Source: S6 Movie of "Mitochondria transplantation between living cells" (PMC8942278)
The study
The authors use FluidFM, a hollow atomic force microscope cantilever with a tiny aperture connected to a pressure controller, to enter single living cultured cells and extract, inject or transplant organelles.

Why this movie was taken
To follow both mitochondrial compartments while the probe, inserted in the cytoplasm, applies negative pressure (a local pulling force). The text indicates human U2OS cells, imaged live at 37 °C by spinning disk confocal microscopy. Left panel: mitochondrial matrix (su9-BFP). Middle: outer mitochondrial membrane (Fis1TM-mCherry). Right: merge, matrix red and outer membrane cyan. The magenta arrowhead marks the extraction site. The printed clock runs from 0.0 to 277.1 s over 164 frames (about 1.7 s per frame on average; even spacing is not stated). Scale bars 5 µm. The methods give −20 to −100 mbar for such experiments; the exact pressure and its start time in this movie are not stated.

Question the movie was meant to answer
Do the matrix and the outer membrane of mitochondria change when a local pulling force is applied, and if so how, where and how fast?

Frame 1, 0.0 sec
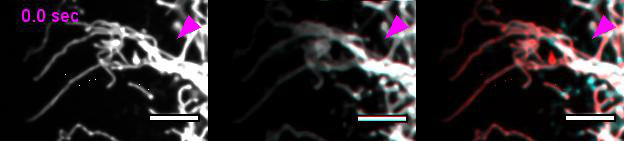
A mitochondrion in this human U2OS cell is a tube within a tube: su9-BFP fills the innermost compartment, the matrix, while Fis1TM-mCherry sits in the outer membrane around it. The inner membrane between them is unlabelled. Such tubules normally run along microtubules, held by motors and ER contacts, and are remodelled by fission and fusion. Suction from the probe will test how this double-membrane tube carries tension: whether it slides, stretches, changes shape or breaks, and whether both compartments yield together.

At present the network is largely tubular and intact. Long, smooth mitochondria of fairly even calibre reach into the cell periphery, their matrix signal mostly continuous, with no regular beading or obvious matrix gaps. Nearer the extraction site they converge into a dense bundle, too bright to resolve single tubules or small gaps. The outer-membrane marker follows the same paths but is relatively weak in the peripheral tubules, so there the matrix will be the clearer readout. A few spots carry outer-membrane marker with little matrix; these may be peroxisomes, which tail-anchored Fis1 can also reach, or membrane fragments. The bundle might reflect ordinary crowding or pull already exerted by the probe; one frame cannot tell, so this is not necessarily an unstressed baseline.

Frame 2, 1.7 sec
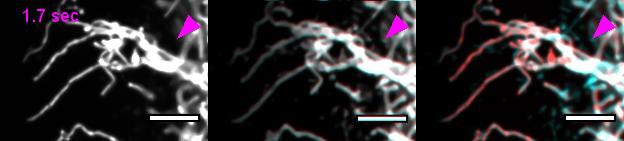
The network holds its shape over this interval: the long peripheral mitochondria keep their paths, outer tips and even calibre, and neither compartment shows beading or a clear new break. Any pull has not yet visibly dragged these tubules inward or reshaped them, either because tension is still low or because microtubules and other tethers are resisting it. The one clear movement runs the other way: a short branch hanging from the lower edge of the bundle opens from a hook into a bend as its free tip advances about 1 µm in 1.7 s, away from the extraction site. That direction and speed fit ordinary motor-driven motility better than suction.

Fis1TM-mCherry brightens at once on mitochondria that are not connected to each other. Cells cannot make and insert that much outer-membrane protein in under two seconds, and mitochondria below the probe blur at the same moment, so this probably reflects focus or image quality. It corrects my first note: the outer membrane is readable along peripheral tubules after all. A teardrop-shaped, matrix-rich body between the branches still carries little outer-membrane signal, for reasons these frames cannot settle.

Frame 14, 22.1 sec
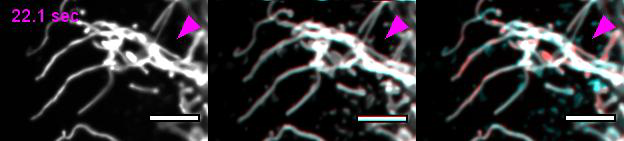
The clearest change is outward. The short branch below the bundle unbends and lengthens into a smooth tubule, its free tip ending roughly 3 µm further toward the periphery while its base stays joined to the bundle. It advances in the first 7–9 s, nearly pauses, then extends again from about 15 to 20 s. This start-stop advance away from the extraction site fits a kinesin pulling the tip along a microtubule better than suction. Matrix and outer membrane advance together.

Close to the probe, the thick bundle narrows and sharpens in a single step between 17.0 and 18.7 s, and tubules below the arrowhead come into view with it, while the peripheral tubules keep their focus and place. The probe probably shifted or pressed that part of the cell, changing which mitochondria lie in the focal plane; a sudden local pull would also fit, a slow tightening would not. Two straight tubules beside the arrowhead come into view more gradually. The matrix-rich teardrop becomes oval and tilts, so it is mobile or deformable. The long peripheral tubules barely move and neither compartment beads, so if force is acting, it has not yet remodelled mitochondria at a distance.

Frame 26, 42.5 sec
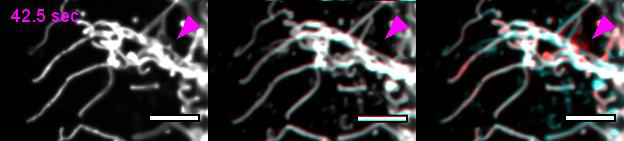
A sudden lurch now strikes the mitochondria at the extraction site, within the last 1.7–3.4 s. Until 39.1 s they change gradually: two straight tubules beside the probe shift their lower ends along the bundle, a short side branch curls, and loops open at the bundle's peripheral end. By 42.5 s matrix signal smears out beside the bundle next to the arrowhead, with no matching outer membrane, and the two markers separate along the neighbouring straight tubules.

Both compartments probably lurched as force arrived. The outer membrane still lies almost where it was before, while the matrix is already displaced and blurred, as expected if the two markers are imaged one after the other and the jerk began between them. Matrix bulging or leaking through a torn outer membrane is possible but less likely, since intact neighbours split too.

Unlike the step at 17.0–18.7 s, this event drags mitochondria toward the probe, so it is the better candidate for the arrival of the pull. The long peripheral tubules barely move and show no clear beading, so the disturbance remains local.

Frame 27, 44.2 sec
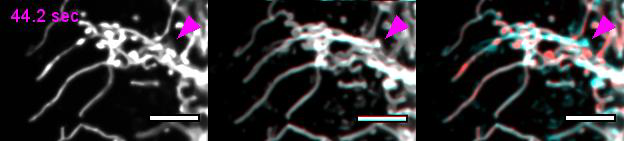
The pull now changes mitochondrial shape, and the two compartments respond differently. Within 1.7 s, matrix in the upper part of the bundle and the long tubule leaving it gathers into beads and thicker segments separated by dim gaps. The outer membrane still runs across those gaps, so this is constriction of the interior rather than complete breakage. Near the arrowhead, an outer-membrane strand separates from the bundle and ends bluntly close to the site, probably pulled there.

The change reaches roughly 10 µm from the probe. The affected tubule's outer tip starts to draw inward, about 0.4 µm in this one interval, while neighbouring long tubules keep their tips and stay smooth. That selectivity suggests tension travelling along particular mitochondria, not a cell-wide signal. Tension can make membrane tubes pearl, squeezing matrix into beads; an accompanying ion or osmotic change is possible. Sequential imaging could offset the markers near the probe, but hardly explains gaps within the matrix channel itself. The disturbance is therefore no longer local, and a simple matrix leak looks less likely.

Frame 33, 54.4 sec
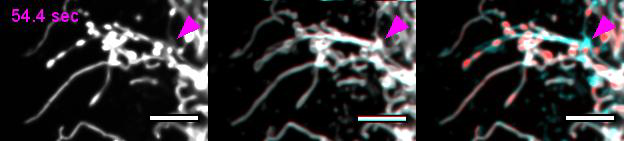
Pulling now spreads pearling from the bundle to connected tubules and starts to draw their free tips inward. In the first affected tubule, matrix gathers into sharper beads with darker gaps, while faint outer membrane still spans the gaps; its tip retracts about 2 µm, much of it by 47.6 s. A second branch begins retracting at about 49–51 s, and its matrix swells at the tip. The adjacent long tubule and the short unconnected mitochondrion barely change, supporting tension carried along particular mitochondria.

At the probe, outer membrane converges on the arrowhead as a taut strand with little matrix, while matrix rounds into separate bodies. A small bead separates from a larger one around 49 s, and the tubule above loses most of its matrix signal. The outer membrane probably bears tension while the inner compartment constricts, possibly dividing; continuity of the unlabelled inner membrane is unknown. Because the mismatch persists as motion slows, sequential imaging is now a poor explanation for it.

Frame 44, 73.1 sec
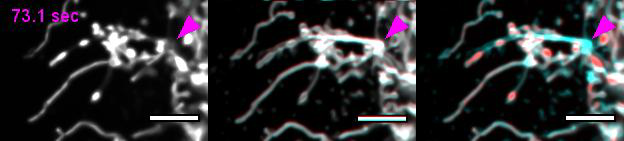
Pearling now matures under sustained pull instead of spreading much further. In the second branch, matrix drains from the shaft into a rounded tip bead, leaving a thin outer-membrane stalk, and the tip retracts only about another 0.6 µm. In the first tubule, the two outermost beads coalesce into one elongated segment at about 66–70 s. Their inner compartments probably stayed joined by a narrow neck, although rapid refusion is possible. This weakens my suggestion of inner-compartment division, at least for this pair. The adjacent long tubule remains unbeaded.

At the probe, two small matrix bodies disappear by 61 s, whether aspirated, displaced or out of focus. A larger matrix-rich body then lengthens toward the site, mostly by 65 s, but stops short of it, while matrix-poor outer membrane collects at the arrowhead and joins a neighbouring patch by 70–73 s. Outer membrane is probably being drawn toward the aperture, with constricted necks holding matrix back.

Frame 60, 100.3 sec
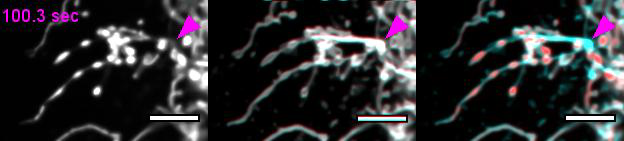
Pearling now appears in two more mitochondria, and only one of them is visibly tied to the bundle. First, a peripheral mitochondrion below the cell's long tubules, with no visible link to the bundle, beads at about 80 s and smooths again by about 92 s: its arch flattens and its matrix gathers into two bright swellings while its outer membrane stays even. Its ends leave the field, so a hidden connection, a spontaneous event or a diffusible signal are all possible.

Then the adjacent long tubule that had resisted follows. By about 82–87 s its matrix becomes slightly uneven and its tip thins and moves about 1 µm outward; between 95 and 100 s matrix gathers abruptly into a row of beads along the shaft. Outer membrane still spans the gaps almost evenly, so the tubule constricts internally without visibly breaking. Matrix in the bundle where it joins separates into rounded bodies in the same seconds, which favours a load passed on through that junction. Slow change followed by fast beading suggests a threshold instability, though a delayed ionic or osmotic change could also trigger it.

The short, previously separate mitochondrion swings up against the bundle by about 78 s, and a swelling forms where they meet by 98.6 s. At the probe, the taut, matrix-poor outer-membrane strand persists, and the two earlier pearled branches shift only slightly. My 73.1 s view that pearling had largely stopped spreading was premature.

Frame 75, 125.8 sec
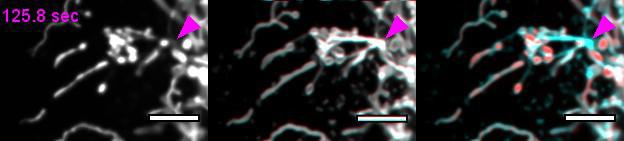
Pull now ends in separation, with the matrix giving way before the outer membrane. In the recently pearled long tubule, gaps between beads start to refill at about 114 s, and by 117 s the tubule parts from the bundle in both compartments. Its new end is rounded and keeps its matrix, suggesting the membranes resealed, and recoils little, so it is probably tethered. Tension may have snapped a constricted neck, or Drp1 may have cut it; neither is labelled.

By 125.8 s the freed tubule's beads merge into a smoother rod, so its matrix probably stayed joined through narrow necks. The second branch, still attached by its outer-membrane stalk, keeps its tip bead. That contrast suggests sustained tension maintains pearling, which can relax on release. The first branch also partly smooths, though a thin strand still links it to the bundle.

Near the freed tubule's outer end, matrix is already interrupted by about 112 s while thinned outer membrane still bridges the gap; the outer membrane breaks there only at 125.8 s. That order fits an inner compartment that constricts first and an outer membrane that holds on longer. Next to the probe, a mitochondrion, probably the short one that had swung against the bundle, straightens toward the arrowhead between about 117 and 122 s: pulling continues there.

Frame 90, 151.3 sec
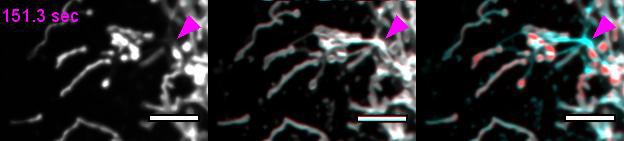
The separated mitochondrial pieces relax and drift while the probe still holds the bundle. The gap near the freed tubule's outer end persists and widens to roughly 3 µm as the distal piece moves outward and straightens, confirming a second separation. Motors or tethers may pull it outward; whether tension or Drp1 made the cut remains unknown. Both pieces stay matrix-filled, so they probably resealed.

The freed tubule loses its remaining beads. The first pearled branch also smooths, although a thin outer-membrane strand still joins it to the bundle, so physical attachment alone does not maintain pearling; that strand may carry little tension. The second branch keeps its stalk and tip bead.

At the probe, a matrix bead present until 142.8 s vanishes by 146.2 s, while the outer-membrane strand beside it persists. It may have been aspirated, burst or left focus. The adjacent rod then dims in both compartments, which fits displacement out of focus better than selective matrix loss.

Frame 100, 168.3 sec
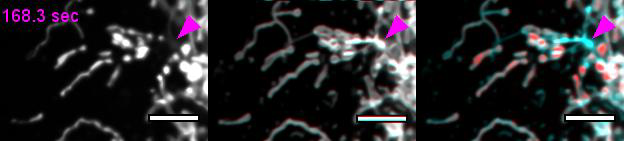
Pull now reaches a mitochondrion below the arrowhead that had stayed smooth. Its bend straightens toward the site by 163.2 s, then by 164.9 s its matrix splits into a rounded upper body and a beaded lower stump. Faint outer membrane may bridge the gap at first, and the stump rises again toward the upper body by 168.3 s, so complete severance is uncertain. Speed and direction fit a sudden load.

The second pearled branch relaxes between 163.2 and 164.9 s: its outer-membrane stalk is no longer visible, and matrix from the tip bead spreads into a short rod. Its release supports tension as what kept it pearled.

The straight mitochondrion beside the probe gathers its matrix into a compact body by 156.4 s, which later fades while faint outer membrane remains. Focus alone therefore no longer explains its earlier dimming well.

Farther out, a curved branch containing both compartments extends about 3 µm from a peripheral tubule, mostly after 159.8 s, probably by motor- or ER-linked transport. By 164.9 s its tip meets, or overlaps, the thin outer-membrane strand that still ties the first pearled branch to the bundle. Pulling has not stopped normal motility.

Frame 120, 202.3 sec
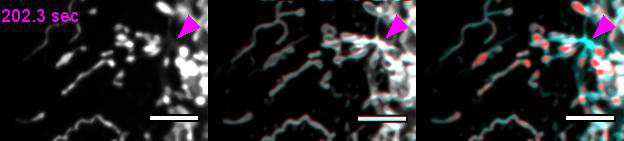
The probe now draws out a tubule from the dense network below it, in two steps. The stump left there at 168.3 s rises toward the site until 171.7 s, then loses its shaft matrix by 173.4 s, leaving small beads at its base. From about 180 to 197 s, a round-tipped matrix extension rises roughly 3 µm toward the arrowhead, near 0.2 µm/s, slow enough for motor-driven extension. It ends in a jerk: at 197.2 s the tip's matrix lurches ahead of the outer membrane, as at 42.5 s, and by 200.6 s the tip has gone and the shaft has lost about half its matrix signal while its outer membrane is undiminished. Outer membrane probably carries the pull while matrix drains or is aspirated; other cells also form matrix-free outer-membrane tubules under pulling force [PMC10998583]. Outer-membrane strands fan from the site toward the network. A neighbouring matrix bead also nears the site, then fades.

Farther out, the first pearled branch comes free: its thin outer-membrane strand parts from the bundle at about 170–172 s, just after the curved branch met it and withdrew. Its matrix then gathers into a broad oval body, so release does not always produce a smooth rod, and shortening or motility may shape it too. The released second branch curls into a hook below the bundle without visibly moving toward the probe.

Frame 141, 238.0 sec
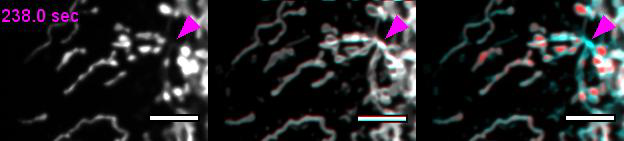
The pull seems to reach a standoff: tension is held near the probe, but pearling no longer spreads visibly. A matrix-poor stalk still joins the arrowhead to the network below, with a small matrix bead partway along and another at its base, both almost stationary. The outer-membrane strands at the site become fewer and straighter, so a small set of strands may carry the load. Bundle matrix remains divided into bodies that stop short of the probe, consistent with necks holding it back.

In that lower network, a large matrix bead travels about 2.4 µm toward the stalk's base, fastest between about 207 and 214 s, as the faint matrix tubule between them shortens. Tension, flow inside the tubule or motor transport could do this; it does not head directly for the probe.

Away from the site, the freed first branch's oval matrix spreads into a narrower bent rod, so its rounding is reversible. The hooked second branch, also free of the bundle, straightens abruptly between 219.3 and 221.0 s, and peripheral tubules bend without beading, so motility and shape recovery continue.

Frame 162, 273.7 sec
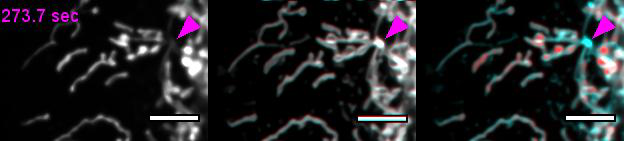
Tension now seems to be giving way strand by strand, and much of the pearling reverses. At the arrowhead, matrix-poor outer membrane gathers into a compact knot by about 255 s. The upper bundle mitochondrion then loses its visible taut link to the site: its near end turns up by 261.8 s and forms a loop by 273.7 s. The thick strand from the knot to the matrix-rich mitochondria beside it also thins, nearly vanishing by the end. These links may have torn or slipped, leaving membrane collected at the aperture, though focus could hide a fine thread.

In the lower network, the basal matrix beads spread into smoother tubules, mostly between 255 and 262 s, although faint strands still reach the knot. Matrix also evens out in the upper bundle and along the freed first branch. Such quick refilling favours surviving narrow necks, though refusion is possible. Beads persist in the lower bundle and beside the probe, so recovery is partial, and the 238.0 s standoff was only temporary.

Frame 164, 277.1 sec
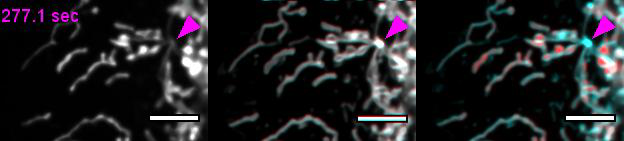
The system holds still over these last 3.4 s: no new beading, separation or jerk appears, and the small shifts of peripheral mitochondria are no more than ordinary motility. The outer-membrane knot stays at the arrowhead with little matrix, and taut strands still run from it into the bundle and the lower network. The release I described at 273.7 s is therefore partial, and some load probably remains, although stillness alone cannot show whether suction is still on.

Rounded matrix bodies persist in the lower bundle and beside the probe, while the separated pieces and released branches remain largely smooth and matrix-filled. Across the movie, that contrast favours local tension constricting the interior within seconds while outer membrane bridges the gaps, with separation in only some tubules. Most of the pearling away from the probe was reversible. Whether Drp1, calcium or osmotic change contributes cannot be judged with these two markers.

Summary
Mitochondria in this cell behave as two nested tubes that carry force differently. They began largely tubular, with ordinary motility and one sudden local shift near the probe at 17–19 s. Between 39.1 and 44.2 s the mitochondria beside the probe lurched, and matrix in the bundle and one attached tubule gathered into beads while outer membrane still bridged the gaps. A second branch followed by about 51 s and the adjacent long tubule at 95–100 s; a peripheral mitochondrion with no visible link beaded only briefly, at 80–92 s. The long tubule parted from the bundle by 117 s and again near its outer end at 125.8 s, then smoothed. The second branch came free at 164.9 s and the first at 170–172 s. Pull later reached the lower network (163–202 s), drawing matrix-poor outer membrane toward the probe. Links near the probe partly gave way by 273.7 s and many beads refilled, though some persisted at 277.1 s.

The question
Yes, both compartments change, and the movie answers how, where and how fast fairly clearly, but the cause only partly. Matrix divides into beads within 1.7–5 s, first in the bundle and out to about 10 µm along an attached tubule (44.2 s), then in a neighbour (100.3 s). Outer membrane is drawn into strands at the probe but stays continuous across most gaps. It separates later and only in some tubules: about 20 s after beading at the bundle (117 s), and about 13 s after the matrix was interrupted at the outer end (125.8 s). Much of the beading reverses (277.1 s). Pressure timing is unknown, there is no unpulled control, and this is one cell, so force as the trigger is well supported but unproven; the unlinked mitochondrion that beaded is the main warning.

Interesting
1. Beading reached neighbouring tubules about 50 s apart, each abruptly. Tension may travel through connections and trigger constriction above a threshold. Moderately sure, because one mitochondrion beaded without a visible connection, and calcium entry can also make mitochondria pearl within seconds [PMC13627768]. In the same study's calcium movie of extraction without membrane disruption, however, mitochondria beaded with no rise of the matrix calcium sensor relative to the matrix label, whereas the sensor rose strongly in that cell once the membrane was disrupted. Test with stepped pressure, a matrix calcium sensor together with the outer-membrane label, and laser-cut connections.

2. Beads merged into smooth rods within seconds, suggesting that narrow inner-membrane necks survive while outer membrane carries the load. Pulling force is known to separate the two membranes and draw out matrix-free tubules in other cells [PMC10998583]. Fairly sure of the merging, less of the necks, since refusion is possible. Test with an inner-membrane label, photoactivated matrix protein crossing between beads, and cells lacking OPA1.

3. The long tubule separated at two places, one near its outer end and far from the probe, with matrix interrupted there before the outer membrane broke; the pieces stayed matrix-filled. Drp1 may cut pre-constricted necks, as in force-induced fission elsewhere, which depends on DRP1 and MFF [PMC10998583], or anchored tubules may snap and reseal. Unsure which. Test with labelled Drp1, Drp1 knockout, microtubule depolymerisation and a membrane-potential dye.

